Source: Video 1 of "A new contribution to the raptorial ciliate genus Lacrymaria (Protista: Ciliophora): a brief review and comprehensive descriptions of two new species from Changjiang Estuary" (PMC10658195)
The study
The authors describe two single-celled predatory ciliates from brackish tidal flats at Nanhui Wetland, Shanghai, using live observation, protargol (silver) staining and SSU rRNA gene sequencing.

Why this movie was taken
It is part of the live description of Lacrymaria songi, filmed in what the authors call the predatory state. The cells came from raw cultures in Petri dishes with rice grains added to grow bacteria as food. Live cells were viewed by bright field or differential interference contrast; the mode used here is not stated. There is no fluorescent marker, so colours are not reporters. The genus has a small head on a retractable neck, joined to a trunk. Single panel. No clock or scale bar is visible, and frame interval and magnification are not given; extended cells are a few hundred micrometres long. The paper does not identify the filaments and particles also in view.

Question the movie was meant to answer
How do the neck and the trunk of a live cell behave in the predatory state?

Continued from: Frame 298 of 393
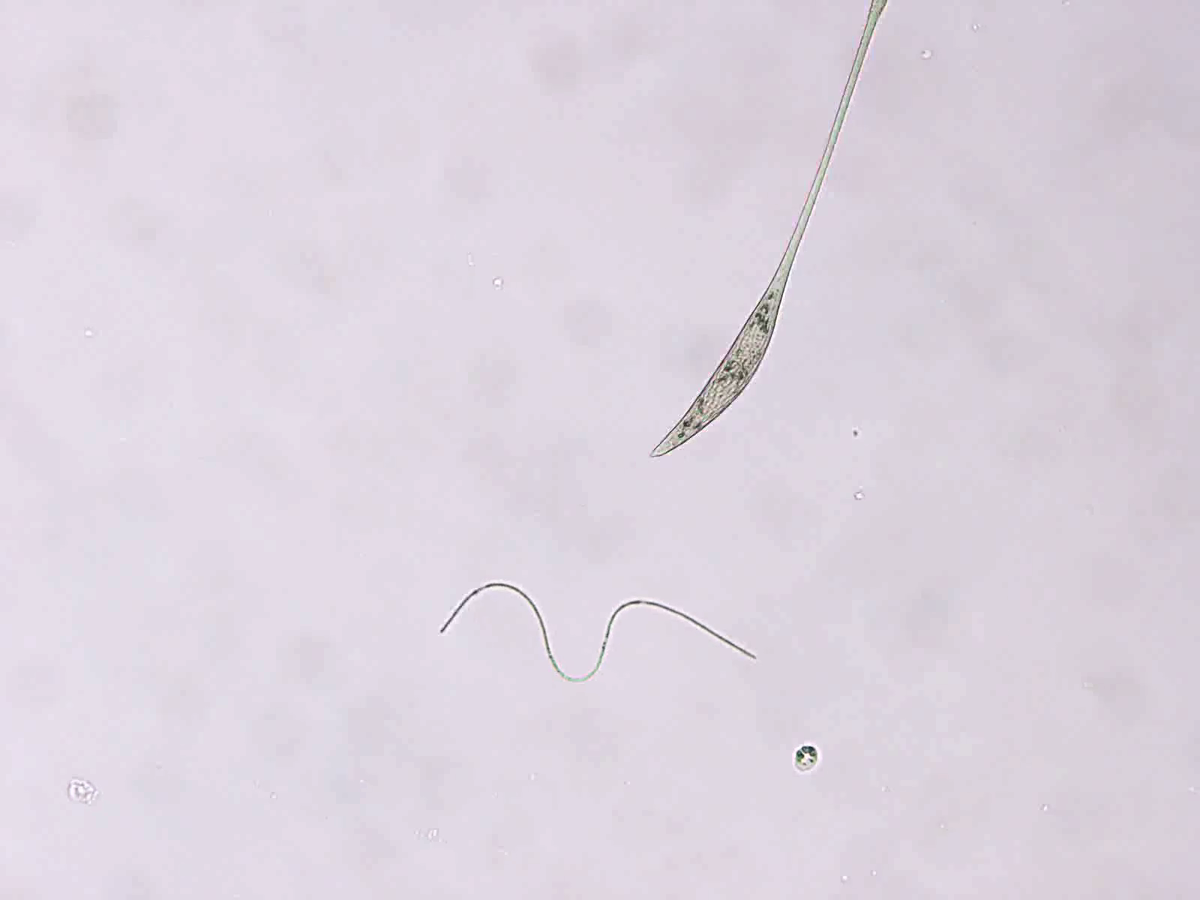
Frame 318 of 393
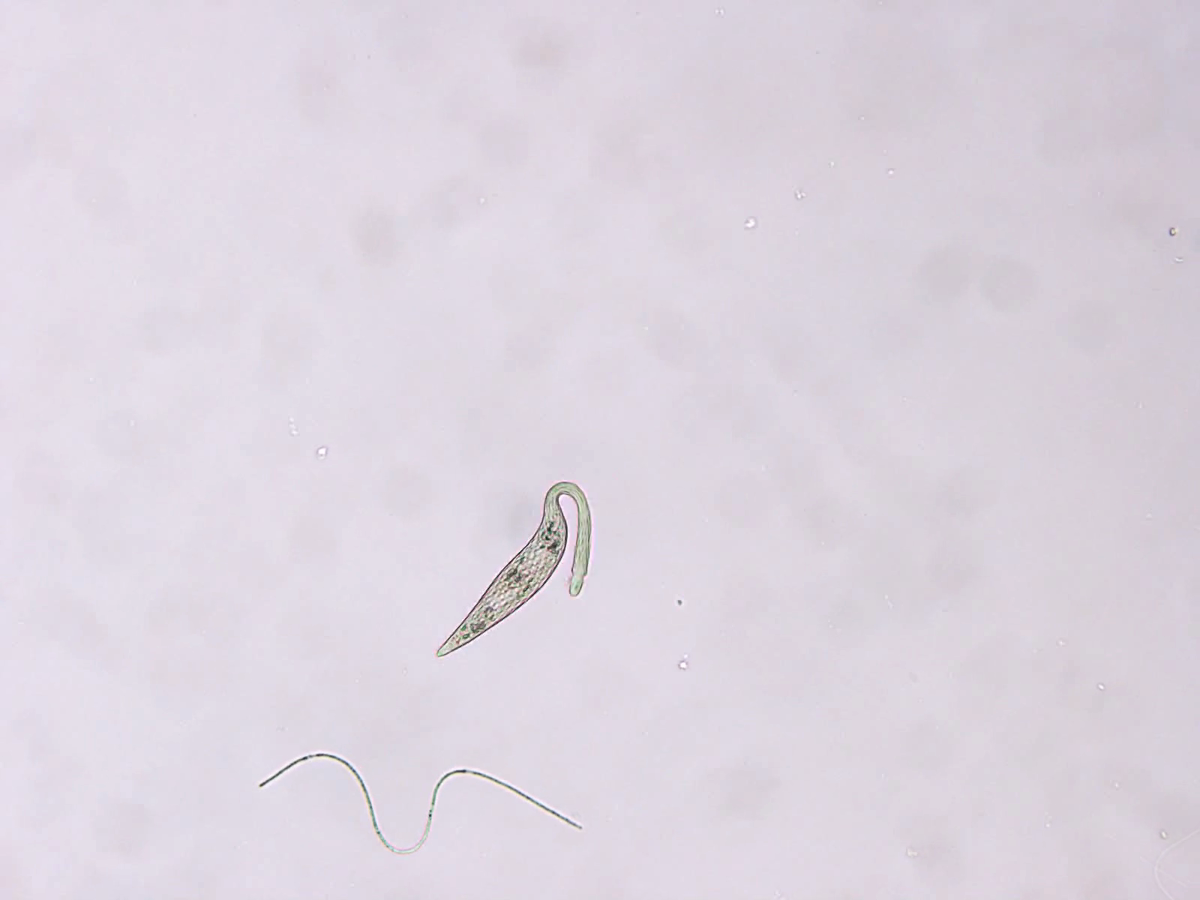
The cell goes through a partial withdrawal and then a deep one, with a full reach between them. From its long reach the neck first shortens by at least a fifth and turns its head, and against the filament the tail slips back by about a tenth of a trunk length. Both soon recover.

The deep withdrawal starts gently, with the neck shortening by about a fifth while the tail holds still. The neck then rapidly loses about 40% of its remaining length, thickens and buckles into an S, while the trunk backs by nearly a third of its length. The trunk ends shorter and wider with inclusions over a tenth closer together, so cortical contraction has probably spread into it while cilia reversed.

Finally the head swings tailward beside the trunk, with little further shortening and no backing. This separates steering, probably by head cilia, from contraction.

The head is in view and empty just before the deep withdrawal and nears the trunk only afterwards. Self-contact therefore cannot explain this contraction either, which favours an internal rhythm.

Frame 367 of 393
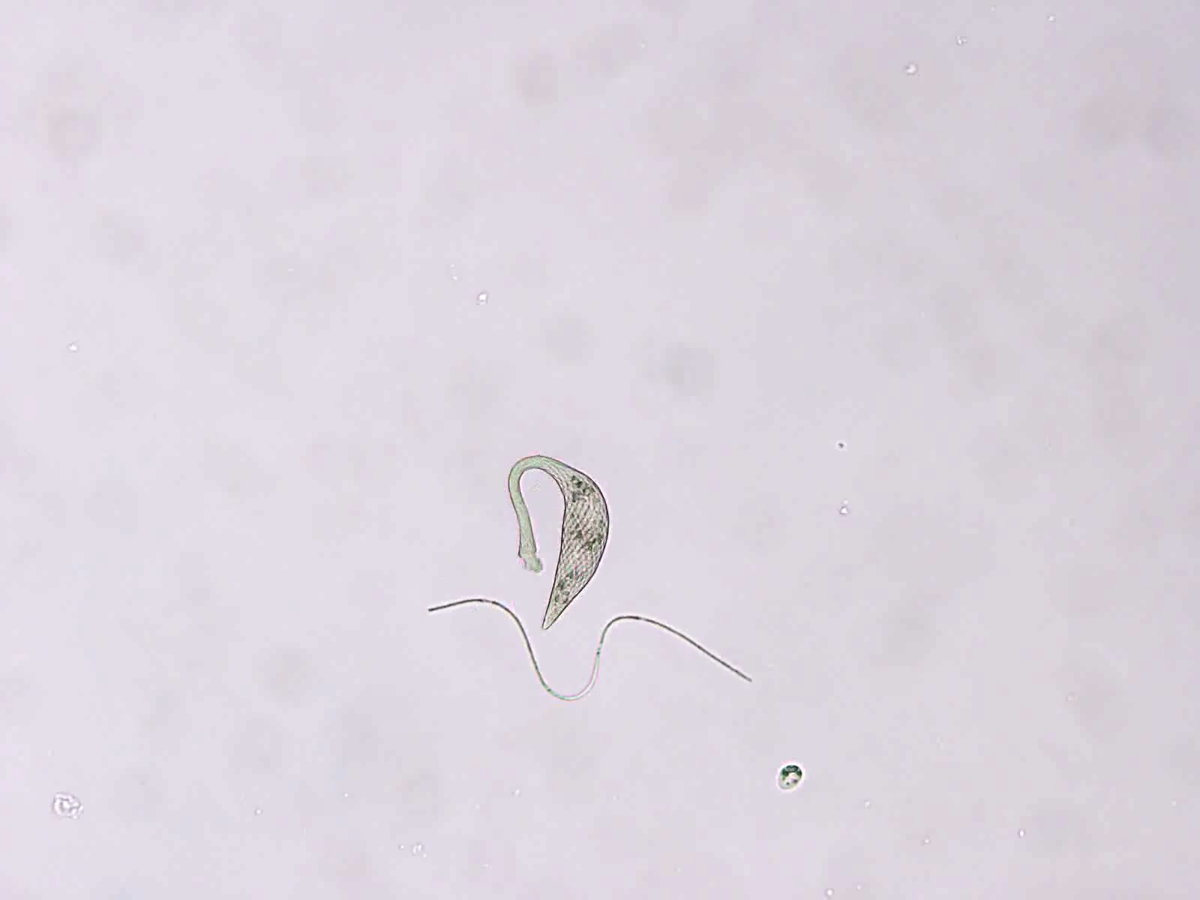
The cell backs up in a long retreat while its head searches beside its own trunk. Against the filament and particles, the tail retreats by well over half a trunk length, as the trunk swings by roughly 35°. The slip is large while the neck shortens and flips its head outward. It gives way to a short advance as the neck lengthens into a reach past the tail, almost to the filament, then resumes as the neck shortens again and hooks against the flank. This supports a loose pairing of shortening with reversed cilia.

The head crosses to the other flank, and the neck slims and grows by over half, reaching tailward, while the trunk moves forward by about an eighth of its length. The front trunk curves progressively toward the neck, so head traction passed round this bend could draw the trunk forward; trunk cilia beating forward could also contribute.

At full reach the head lies over the filament, which neither bends nor follows. The neck then loses about two-fifths of its length and thickens, and the trunk slips back slightly. Light contact could have triggered this, but an internal rhythm remains possible. No prey is visible on the withdrawn head.

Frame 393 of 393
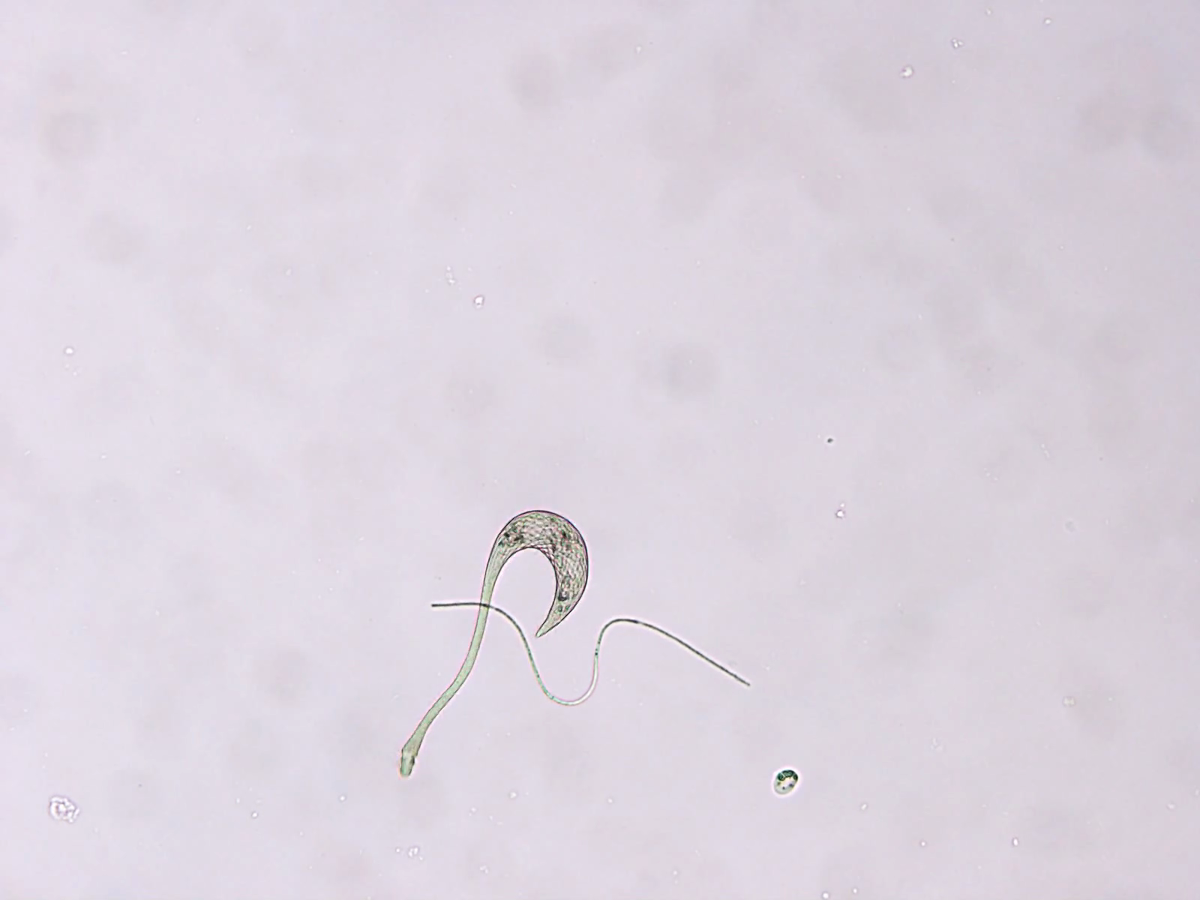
The cell finishes the movie still casting, and its trunk now bends round to follow a tailward reach. The neck first shortens by about a quarter, then flings forward to nearly twice that length. It next swings its head through about 70° with only slight shortening and little change in tail position, which again separates steering from contraction.

The neck then loses about a third of its length and hooks back, while the trunk backs up by about a sixth of its length without clearly shortening. This repeats the pairing of withdrawal with probable ciliary reversal.

On the last reach the neck more than doubles in length and slims. The front trunk and its inclusions slide round a bend that itself shifts a little toward the head, and the tail advances about a sixth of a trunk length before the neck curves again. Head traction can therefore plausibly pull a curved trunk forward, as suspected in the previous tailward reach, though trunk cilia may contribute.

The neck crosses the filament with little disturbance, and no prey is captured in view. Repeated casting still fits an internal rhythm.

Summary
*Lacrymaria songi* hunts by repeatedly reaching with a small head on an extensible neck while the bulkier trunk acts as a movable anchor. There is no clock, so times are frame numbers. In early casts (frames 1–86) the neck extended, folded and swept while the trunk mostly held still or followed the head. From about frame 87, withdrawals often came with backing of the whole cell and with a trunk about a tenth shorter and wider. The retreat over frames 200–249 was the deepest: the neck fell below half its length and the tail backed about four-fifths of a trunk length. The cell then recovered, with renewed reaches by frame 298, another deep withdrawal by 318, a long retreat by 367 and a last reach round a bent trunk at 393. Head cilia probably pull and steer, cortical fibres probably contract, and ciliary reversal probably drives backing. These mechanisms are inferred from *L. olor* and from the motion here. No prey capture was visible.

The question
The movie answers the question partly. It shows the movements clearly: the neck lengthens, thins, bends, sweeps and shortens through repeated casts, while the trunk anchors, follows, bends, backs up or shortens. Frames 1, 64 and 393 show long reaches with a hooked, straight and curved trunk. Frames 73–75 show neck folding and re-extension with a still trunk, frame 87 withdrawal with slight backing, and frames 113 and 249 contraction of both regions. The movie does not show a strike or feeding, so "predatory state" rests on the authors' description. A fringe of head cilia is glimpsed at frame 33, but no beat is resolved, there is no time or length scale, and the head left the field during several long reaches.

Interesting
Backing, neck shortening and trunk shortening grow together but are only loosely coupled. Shallow folds occurred with neither backing nor trunk shortening (frame 73), whereas deep withdrawals combined all three (113, 132, 176, 249). Ciliary reversal and contraction may have different calcium thresholds or local control. I am fairly sure of the pattern and unsure of the cause; high-speed imaging of cilia with a calcium indicator could test it. Between frames 77 and 166, successive folds were about 4 to 17 frames apart, so any internal rhythm is irregular; longer filming of cells in particle-free water could show whether contact is needed.

Dark inclusions stay in the trunk and out of most of the neck even when the neck is short and thick (249). A cytoskeletal barrier, or simply a narrow neck, could keep the feeding shaft clear. I am confident of the distribution only; electron microscopy and tracking of labelled food vacuoles could test this.

The nearby filament has different curves at 64 and 393, and its free end straightens between frames 295 and 296 while the ciliate is not touching it. It may be a gliding cyanobacterium, which would also weaken its use as a position reference, although surrounding particles give a check. I am unsure of its identity; filming it without the ciliate, and checking chlorophyll autofluorescence, could help.

